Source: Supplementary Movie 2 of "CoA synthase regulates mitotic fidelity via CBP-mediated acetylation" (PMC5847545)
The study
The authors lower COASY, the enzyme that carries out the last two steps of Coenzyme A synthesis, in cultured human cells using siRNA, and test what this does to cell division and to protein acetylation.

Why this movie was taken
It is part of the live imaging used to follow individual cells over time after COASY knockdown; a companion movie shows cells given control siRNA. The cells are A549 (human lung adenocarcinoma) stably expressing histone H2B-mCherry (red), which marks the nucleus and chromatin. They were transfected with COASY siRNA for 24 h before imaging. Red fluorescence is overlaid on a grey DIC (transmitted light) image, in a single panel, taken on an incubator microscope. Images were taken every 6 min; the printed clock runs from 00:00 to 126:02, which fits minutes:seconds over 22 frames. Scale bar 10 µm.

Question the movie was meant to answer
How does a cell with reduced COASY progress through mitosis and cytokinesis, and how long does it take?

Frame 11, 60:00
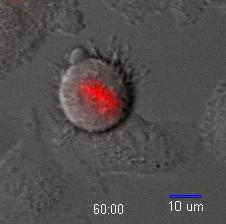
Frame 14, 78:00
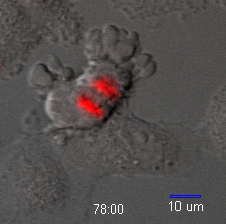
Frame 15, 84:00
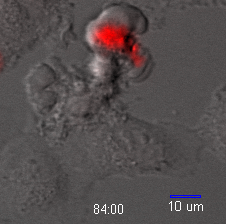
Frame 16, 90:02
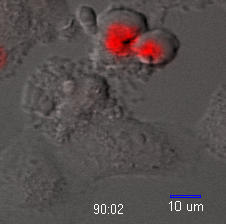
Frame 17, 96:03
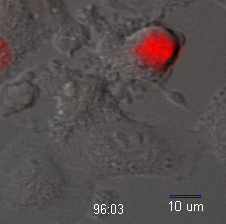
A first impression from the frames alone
Both anaphase chromosome sets are carried into one half of the cell, apparently as a unit. Seen: at 78:00 two parallel H2B bands lie on either side of the narrowing cell, and by 84:00 all detectable H2B is in the upper lobe and its side bulge, 17-22 µm away. The lower set had to pass the site of the candidate furrow. Inference: the sets may still be coupled through the spindle midzone, so cortical contraction and cytoplasmic flow shift the whole spindle while the cytoplasm behind is left without chromatin. This differs from ordinary furrow regression, in which both sets simply remain in one cell. Established: pressure imbalance between poles can displace furrows and spindles in other cells.

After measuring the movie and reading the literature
Both chromosome sets end in one cell half
In the one COASY-depleted lung cancer cell filmed, both freshly separated chromosome sets ended up in the same blebbing half within six minutes, leaving the other half with almost no detectable DNA; it looks like a strong case of the unstable failed division already known from other treatments, but the cause was not tested.

Limits first: this is one knockdown cell of one filmed, against one control cell that divided normally. Spindle, myosin and cytoplasmic flow were not imaged and frames are 6 min apart, so the mechanism and any role of COASY are untested.

What is seen is solid. At 78:00 two equal chromosome plates lie 8.0 µm apart; the control sets are 13.6 µm apart in their first anaphase frame. The cell carries large blebs, mostly on its upper and left sides. At 84:00 the round lower half has become a low ruffled remnant, with a neck rising to a swollen upper lobe where bleb clusters had been. On the division axis, 53% of the H2B signal was below the midpoint at 78:00 and none at 84:00 or 90:02. The chromatin centre moved about 20 µm while the neighbour moved under 0.2 µm. Residual red in the remnant is about 0.3% and diffuse; it reaches 1.7% by 126 min, centred on a bright granule as display background rises, without a nucleus appearing.

'As a unit' is not shown. The plates are no longer parallel at 84:00: red is split 83/17, then 64/36, then one mass. Coupled sets and sets swept separately could both give this.

The best account is contractile shape instability: one half contracts, the other yields by blebbing, and contents are squeezed across an unstable neck. This is inference from simultaneous collapse and swelling. Blebs on the lower half's left side show that yielding was not confined to one pole. Spindle pulling, and ordinary regression with a trailing cytoplasm, remain possible; late DIC does not show whether the halves are still joined.

The source paper displays the event: Fig. 1d is this cell at 72 and 84 min. Its text counts cytokinesis failure, 2.3% rising to about 60%, but I found no discussion of the DNA-free half or the blebs. The cell's anaphase at about 70 min is much earlier than the knockdown mean of 162 min, so it may be atypical.

The nearest opened paper, PMC5230765, reports oscillating, eccentric furrows and one-cell-two-nuclei outcomes after anillin loss; others tie unequal pressure or polar contractility to furrow displacement. What is left as new is a vivid instance under COASY siRNA. Classic papers on furrow displacement and spindle rocking were not opened, so absence from print is not claimed. Counting this outcome among the authors' >35 filmed cells per sample is the cheapest decisive step.

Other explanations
1) Spindle rocking: astral microtubules pull an anaphase spindle through the furrow (about 13%). For: sets close together. Against: simultaneous cortical collapse, plates no longer parallel; untested for lack of a tubulin image. 2) Ordinary furrow regression plus shape change of one binucleate cell, the remnant being its trailing cytoplasm (about 10%). Not excluded: late DIC does not resolve whether the halves are still joined. 3) Lower chromatin left behind out of focus (about 2%). Against: 0.3% diffuse residual, no nucleus reappears in the flattened remnant to 126 min; the same detection finds both control daughters. 4) Drift or splice (<1%): neighbour registered within 0.2 µm; Fig. 1d shows the same event. 5) Photodamage or death-like blebbing as main cause (about 5%). Against: the cell respreads and its chromatin decondenses by 108-126 min.

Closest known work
Nearest opened: PMC5230765 (passages): anillin-depleted or S635A HeLa cells show oscillating, eccentric furrows and, by H2B time-lapse, end as one cell with two nuclei. Same: unstable division and two-nucleus outcome. Left as new: the COASY setting and both sets visibly leaving one half, which the passages read do not describe (its videos were not seen). PMC3325936 (opened): anillin depletion gives cortical oscillations, lateral ring instability, regression. PMC5691081 (opened): anillin/DIAPH3 disruption, mis-positioned furrows, about 80% binucleate after anillin depletion. PMC8065111 (opened): states unequal pressure destabilises the furrow and polar blebs relieve it; DIAPH1 loss causes excess blebs. PMC10238489 (opened): fly neuroblasts, polar contractility and furrow displacement; cites Sedzinski 2011. PMC1853238 (opened): Plk1 inhibition blocks anaphase B and furrowing; differs, no furrow contraction in HeLa. From memory only, not opened: Sedzinski 2011, Straight 2005, Rankin & Wordeman 2010; two guessed ids were unavailable.

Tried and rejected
Drift between frames 14 and 15 (rejected). Chromatin remaining in the lower half (about 0.3%, diffuse). Tracking the sets as a rigid pair (failed: equal plates become an 83/17 split, and fit components need not be the sets). DIC flow measurement not run: 6 min and a complete shape change leave nothing to match. Red channel alone is unusable because DIC is blended in; red minus green/blue used. Absolute intensity not used (per-frame scaling). Control frames 12-14 lack the red overlay and clock and were excluded.

